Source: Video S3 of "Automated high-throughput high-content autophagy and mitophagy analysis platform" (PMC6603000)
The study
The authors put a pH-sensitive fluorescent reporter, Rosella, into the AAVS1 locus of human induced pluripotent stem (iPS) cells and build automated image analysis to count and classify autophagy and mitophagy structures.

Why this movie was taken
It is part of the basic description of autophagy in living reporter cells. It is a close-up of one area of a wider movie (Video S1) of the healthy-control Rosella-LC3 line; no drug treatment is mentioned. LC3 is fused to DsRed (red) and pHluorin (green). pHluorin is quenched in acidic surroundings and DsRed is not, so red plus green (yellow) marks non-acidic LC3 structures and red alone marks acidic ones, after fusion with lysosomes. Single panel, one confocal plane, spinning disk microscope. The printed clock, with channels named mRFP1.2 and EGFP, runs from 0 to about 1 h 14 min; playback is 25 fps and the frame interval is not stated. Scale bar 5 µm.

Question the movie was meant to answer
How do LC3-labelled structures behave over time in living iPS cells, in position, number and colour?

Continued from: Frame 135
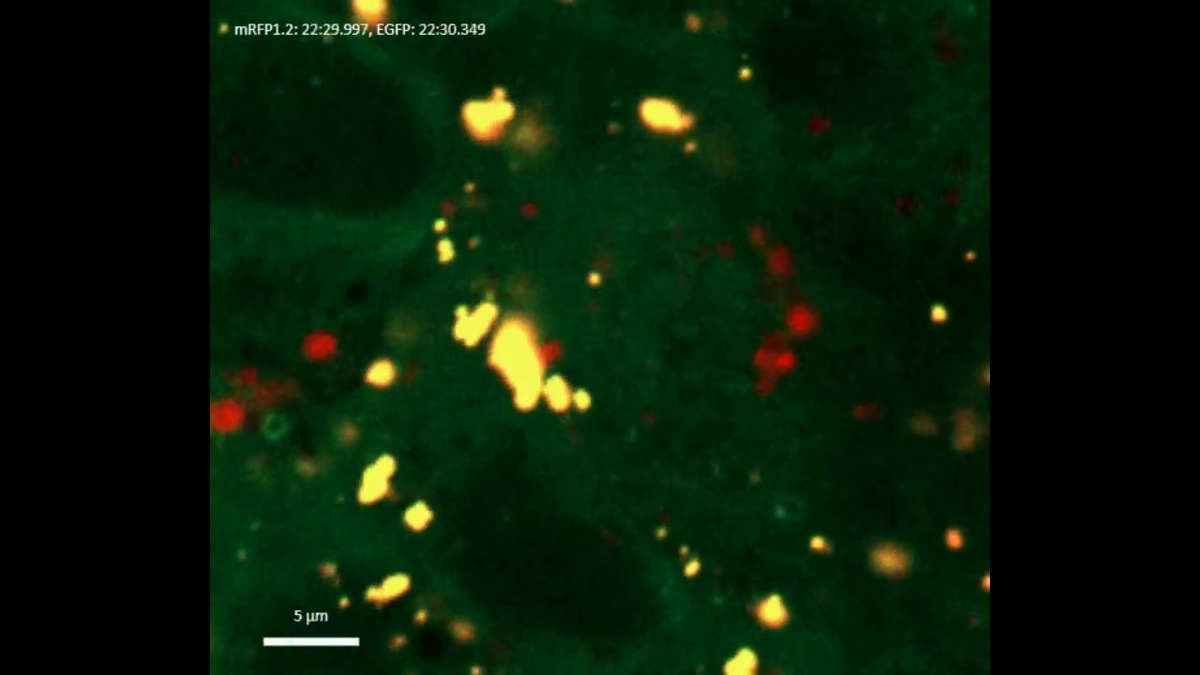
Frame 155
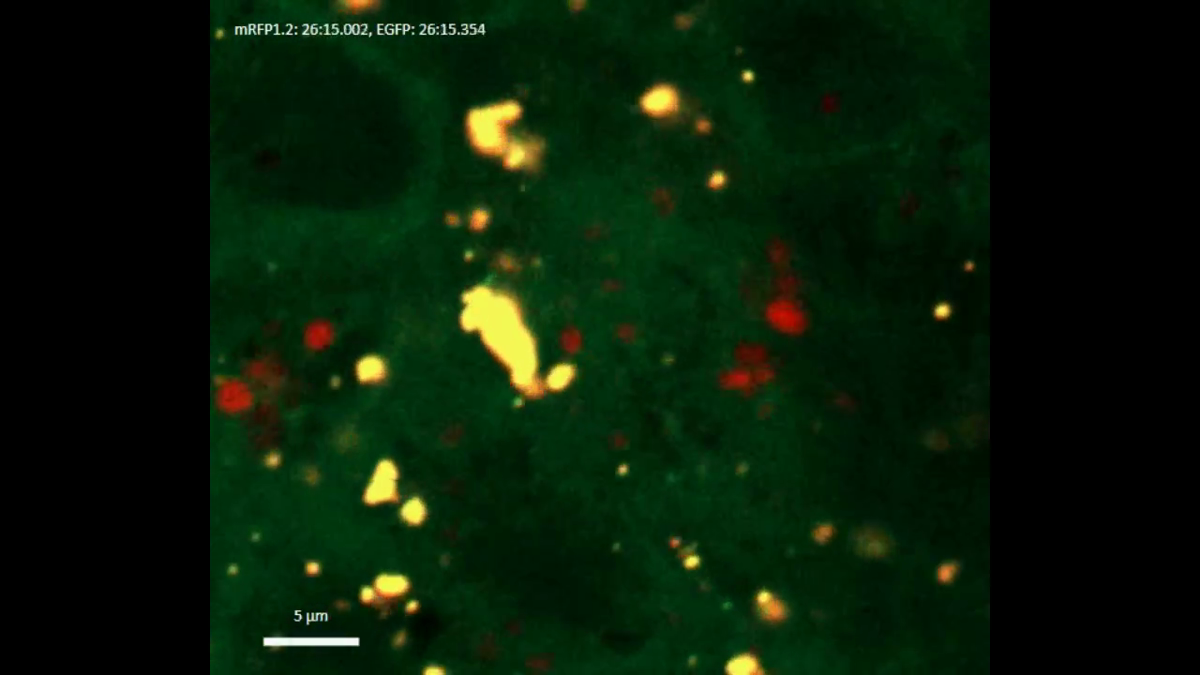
The dividing cell's chromosomes are starting to show. Where the nucleus lay, short dark strands that exclude diffuse pHluorin become visible by about 25:45–26:15, as condensed chromosomes would after envelope breakdown. Most DsRed-only autolysosomes in this cell now lie on the side away from the large LC3 mass, and the group beside the mass has nearly gone from view.

Repeated contact with an autolysosome has not acidified the mass. The DsRed-only body that returned to its nuclear side at 21:30 stays through 23:15. By 23:30 that edge is clear, small DsRed-only bodies lie farther off, and the mass keeps its bright pHluorin. Docking that was released, or mere crowding, fits better than fusion, though saturation could hide slight mixing. The mass also takes back its upper lobe by 23:45, while its two tail beads draw into one outline, as loosely tethered vesicles would.

Small LC3 bodies near the upper-left nucleus become DsRed-weighted by 25:30 and remain so at 26:15. Partial acidification is possible, but they also shift and blur. Another punctum leaves the upper LC3 body, travels about 2 µm and turns only briefly DsRed-weighted.

The far-left ring fades after 23:45. Dim DsRed appears near its site at 26:15, but neighbouring autolysosomes could supply it, so maturation is unproven.

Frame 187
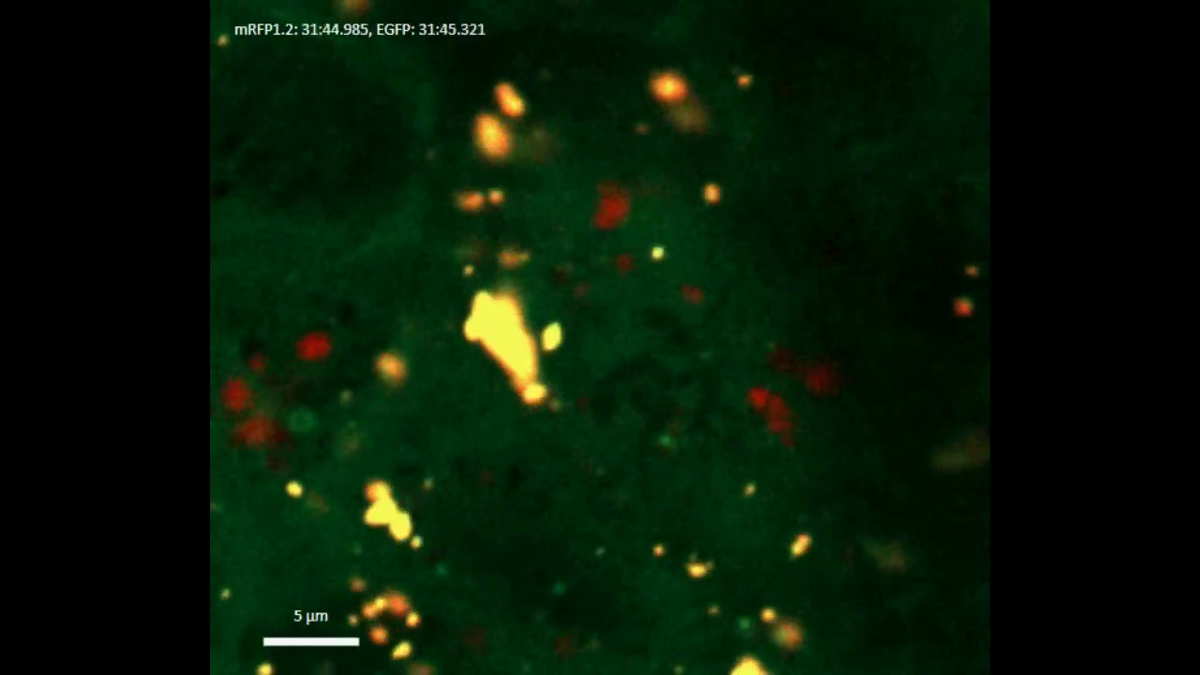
The central cell is in prometaphase, gathering condensed chromosomes and moving its autolysosomes to opposite sides of them. The dark strands become longer, arm-like threads by 30–32 min. A DsRed-only group builds up above them from about 29:45, nearly 2 µm across and without a visible pHluorin-positive precursor, so autolysosomes probably gathered there or entered the plane. The larger group on the other side shifts about 3.5 µm farther off, and the two centres are about 11 µm apart at 30:15 and 14 µm at 31:45. Transport to separating spindle poles would do this, though no pole marker shows it.

The candidate autophagosome in the neighbouring cell has not matured. A pHluorin ring about 1.5 µm across is back beside the far-left autolysosomes at 28:00 and clear again at 31:45, so the DsRed near its site at 26:15 probably belonged to neighbours. If it is one structure, it has stayed non-acidic for nearly 32 minutes.

Several LC3 bodies, at the top of the field and near the far-left group, dim and look more DsRed-weighted. Focal drift, exposing ratios that saturation had hidden, is likelier than coordinated acidification.

Tethered clusters keep rearranging. The large mass's paired tail beads separate by 29:45; one moves about 2 µm up its flank while the other docks at its tip. At lower left, a bead detaches from the triangular body, then rejoins.

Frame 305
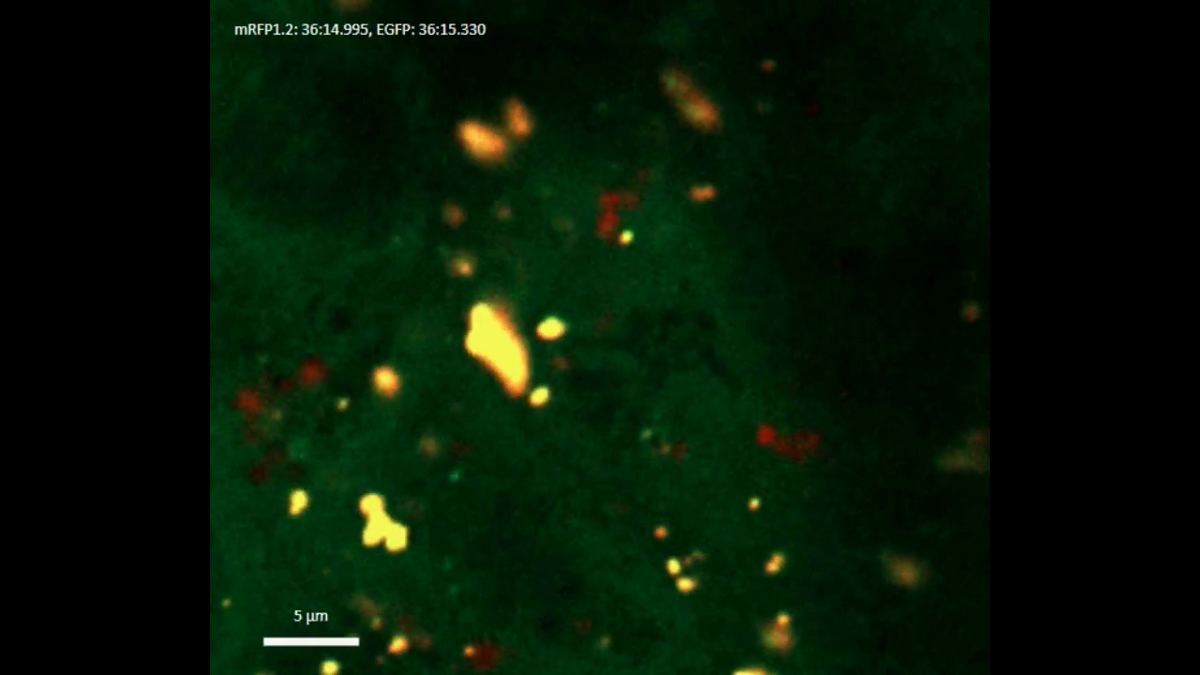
The central cell is bringing its chromosomes to a metaphase plate, with its autolysosomes on either side. The dark threads draw into an irregular band about 8 µm long by 33–36 min, roughly 14 minutes after the nuclear outline was lost; other work puts envelope breakdown through alignment at 10–20 minutes (PMC8414588). The authors label it the metaphase plate and the DsRed-only groups "partitioning of autophagic vacuoles". These groups now lie about 15 µm apart on opposite sides, after the lower-right one moves roughly 2 µm farther away, and the band lies almost square to the line joining them. Lysosomes gather at the microtubule-organizing centre in interphase cells (PMC8414588), so dynein at the spindle poles could hold them there, but no spindle marker tests this.

The two groups that parted around the nucleus by 16:45 may already have been following separating centrosomes. That is uncertain, because the group nearer the large LC3 mass thinned out before the present upper group assembled.

A punctum carrying both signals sits against the upper group at 35:15 and 36:15, with pHluorin still bright. The large LC3 mass, at one end of the plate, also stays non-acidic. Many lower-left puncta disappear without DsRed-only successors, and a neighbouring nucleus fades without showing chromosomes, so the plane is probably drifting.

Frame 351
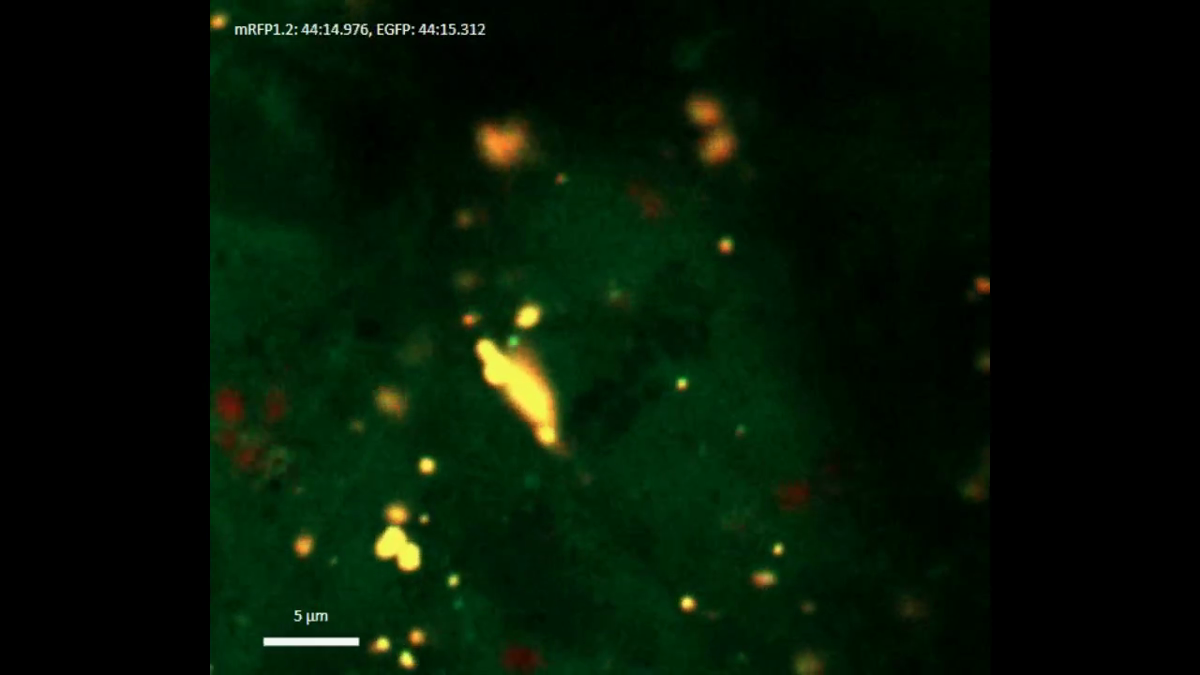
The dividing cell remains in metaphase or late prometaphase and is compacting its chromosomes. The dark band grows denser and narrows from about 5 to 3.5 µm across, staying roughly crosswise to the line joining the two DsRed-only groups, within about 60–90°. No two separating chromosome sets are clear. Tightening on the spindle would do this, although tilt or a shift of plane could contribute.

The autolysosomes stay on opposite sides, about 19 µm apart at 42:00 and 17 µm at 44:15, but both groups dim and the upper one nearly vanishes at 42:45 before faintly returning. Poles tilting out of focus, or bleaching, are likelier than turnover. The punctum carrying both signals leaves the upper group; if correctly followed, it ends about 5 µm away, still non-acidic, so that contact too was reversible. Lack of new LC3 structures here would not be surprising, because autophagosome synthesis was found to be repressed in mitosis (PMC7138195), though another study reports active flux (PMC5129964).

The large LC3 mass reabsorbs its tail bead and briefly touches a neighbour without losing pHluorin. The far-left ring returns sharply at 38:45 and 41:30; if it is one structure, it has stayed non-acidic for over 41 minutes.

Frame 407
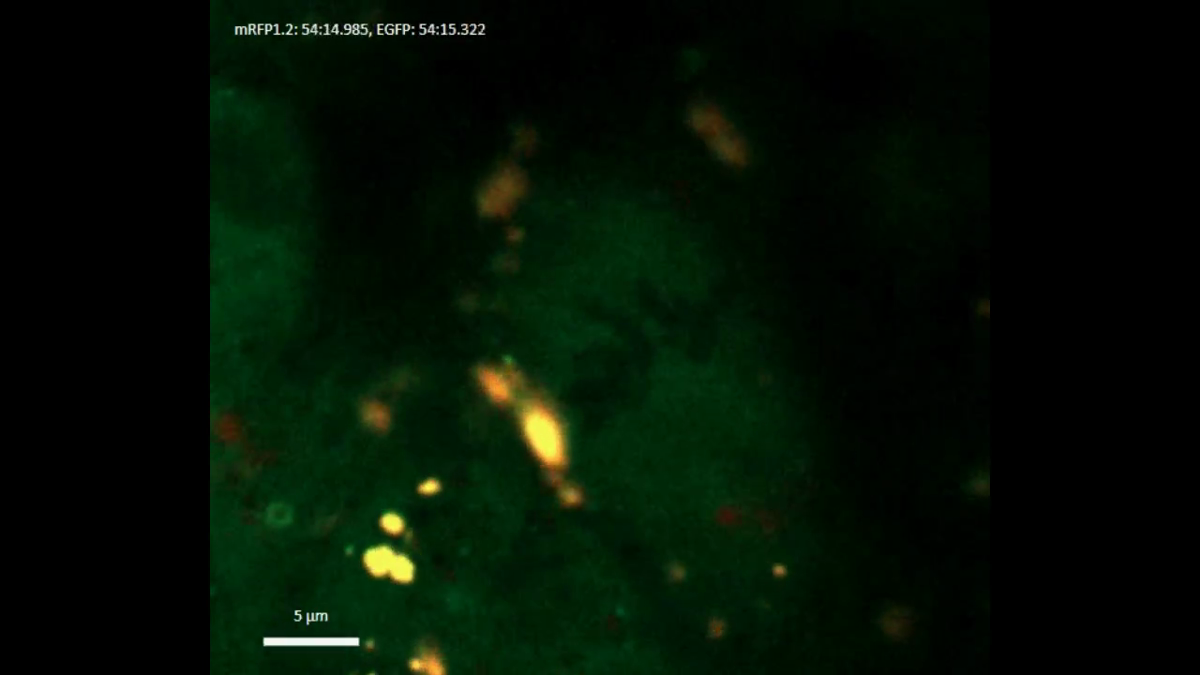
The dividing cell has probably not reached clear anaphase, at least 18 minutes after its plate was recognised and about 32 minutes after its nuclear outline was lost. The dark chromosome region has a ragged, fingered edge, as protruding arms would give, but does not resolve into two separated sets. The lower-right autolysosomes shift about 2.5 µm by 52:30 while the upper group disappears from view. Spindle rotation or tilt could do both, so partitioning cannot now be followed. Dark spaces also open around the cell. Mitotic rounding would pull it from its neighbours, but in the authors' wider view dark areas spread far beyond this cell over the same minutes, so the plane is probably leaving much of the colony.

The large LC3 mass behaves as a loosely tethered cluster. A cleft isolates its upper lobe by 47:30, and a neighbouring bead docks there by 49:00. That lobe becomes dimmer and more DsRed-weighted by 54:15. Partial acidification is possible, but bodies at the top of the field dim similarly, so defocus or bleaching is likelier. At lower left, a joined pair parts, then touches again.

The far-left pHluorin ring stays clear from 47:30 onward; if single, it has remained non-acidic for about 54 minutes, further favouring a stalled autophagosome or an LC3-coated vesicle.

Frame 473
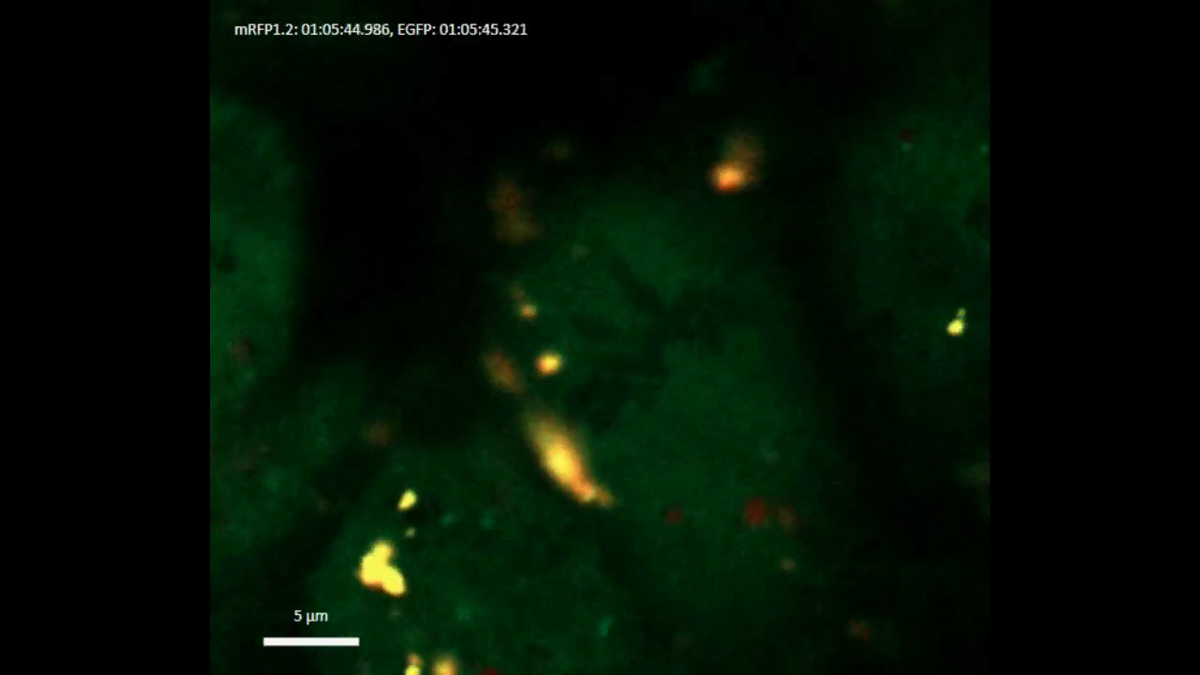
The dividing cell is holding its chromosomes at or near metaphase, now about 29 minutes after its plate was recognised and over 40 since its nuclear outline was lost. The fingered dark band shifts and tilts but never splits. Chromosomes may still be aligning, keeping the spindle checkpoint active; imaging stress is another possible cause. The lower-right autolysosomes dim, then sharpen by 1:05:45 as a few DsRed-only bodies still on their side of the plate. The opposite group stays out of view, so inheritance remains unresolved.

The large LC3 mass, at the cell's border, dims around 1:02, then recovers while its tail bead separates and rejoins. Much of it is no longer saturated, and it still carries both signals about equally, so its interior looks non-acidic too. At lower left, a third bead docks onto the pair by 56:15 and stays; it turns DsRed-weighted, then regains pHluorin. A punctum in the right-hand neighbour also turns from DsRed-weighted to pHluorin-bright. Such reversals suit focus better than acidification, although a body at the top brightens yet stays DsRed-weighted, so partial acidification remains possible there.

The far-left ring blurs by 57:45 but is back from about 59:30 to 1:01:30, still without DsRed, then is lost by 1:03:45. If it is one structure, it has avoided acidification for about 61 minutes; its final fate is open.

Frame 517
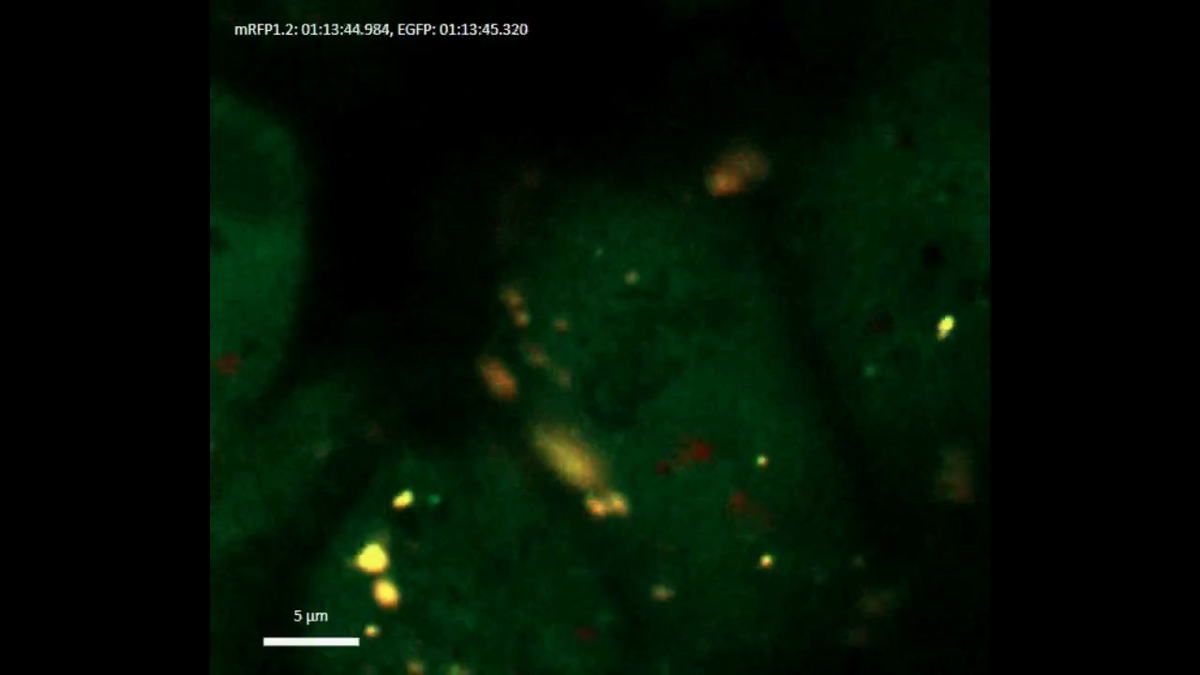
The dividing cell keeps its autolysosomes on one side of its chromosomes but does not hold them in a fixed cluster. Beyond the plate, the few DsRed-only bodies become a band about 7 µm long by 1:10:00, then thin into two small groups. Movement around a tilting spindle pole and through the focal plane would explain this better than rapid formation and breakdown. The dark chromosome region shrinks into an uneven patch by the end without resolving into two sets. Anaphase remains unproven about 37 minutes after the plate was recognised and about 50 after the nuclear outline was lost, and inheritance is unresolved.

The third bead I described as staying docked at lower left turns DsRed-weighted, then fades around 1:11:00. The remaining pair separates, both still non-acidic. The large LC3 mass, now unsaturated, keeps both signals about equally, and its tail resolves into two beads that swing crosswise, as tethered vesicles would.

Over 74 minutes, clusters rearrange and contacts reverse, but no body is convincingly followed through acidification. Autolysosomes show that maturation has occurred; this single plane cannot measure its rate.

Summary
LC3 marks autophagosomes, and Rosella's pHluorin goes dark once fusion with lysosomes acidifies them, leaving DsRed. These iPS cells hold both stages from the first frame, so autophagy was already running. Autolysosomes regroup beside the central nucleus and, by 16:45, lie in two groups about 8.5 µm apart along its border. From about 15:45 to 22:15 diffuse pHluorin fills that nucleus, from under half to about 0.85 of the cytoplasmic level, while neighbouring nuclei stay near 0.5, which points to nuclear envelope breakdown. Dark chromosome threads appear by 26 min and form the authors' metaphase plate by 36:15, with autolysosomes about 15 µm apart on either side and up to 19 µm at 42:00. The plate never clearly splits by 1:13:45, and the upper autolysosome group leaves view.

Non-acidic LC3 bodies cluster, part and rejoin throughout. The large mass stays non-acidic despite two spells of contact with an autolysosome (about 17:30–20:00 and 21:30–23:15), and behaves like loosely tethered vesicles. Late dimming and shifts toward DsRed probably reflect focus or bleaching, although partial acidification cannot be excluded.

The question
The movie answers partly. Position is clearest: LC3 structures move micrometres within minutes, contacts reverse (19:00–22:30), and autolysosomes redistribute from one perinuclear cluster (0:00) to opposite sides of the plate (36:15). Number is unreliable. Fewer structures are visible at 1:13:45 than at 0:00, but one drifting plane cannot separate turnover from loss of focus or bleaching; in the authors' wider view, dark area grows from about 14% to 44% of the field. Colour shows both acidity states coexisting, but no single body is convincingly followed from pHluorin-positive to DsRed-only. Several turn DsRed-weighted and then recover, as at lower left before 1:05:45, which argues against stable acidification. The movie therefore shows rearrangement, without measuring the rates of autophagosome formation or maturation. Much of it also covers mitosis in the central cell, when autophagosome synthesis was found to be repressed (PMC7138195), though another study reports active flux (PMC5129964).

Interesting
1. Autolysosomes separate as the nuclear envelope breaks down and before the plate is recognised (16:45–36:15), perhaps following centrosomes and so being shared between daughters. The first upper group thins out before the later one assembles, so its identity is not continuous. Sharing need not be equal: human neural stem cells can inherit lysosomes asymmetrically (PMC8836802). Confidence is moderate for the arrangement and low for the mechanism. Imaging labelled centrosomes and lysosomes in three dimensions through cytokinesis, with and without dynein inhibition, would test it.

2. Some LC3 structures resist acidification: the large mass throughout, including late frames where it is no longer saturated, and a recurring pHluorin ring in a neighbouring cell from the first frame to about 1:01:30. They could be stalled autophagosomes, or the ring an LC3-coated single-membrane vesicle. Confidence is moderate for the mass and low for the ring, whose identity is interrupted. Correlative electron microscopy, LAMP1 and syntaxin 17 labelling, and unsaturated imaging would help.

3. Mitosis seems prolonged. Alignment takes about 14 minutes from loss of the nuclear outline, but no anaphase shows in the next 37 minutes. Spindle-checkpoint activity or imaging stress could explain the delay. The dark gaps between cells by the end are probably largely a plane shift, since they open across the wider field too. Confidence is moderate for the delay and low for its cause. Histone labelling and lower-light controls would distinguish these.

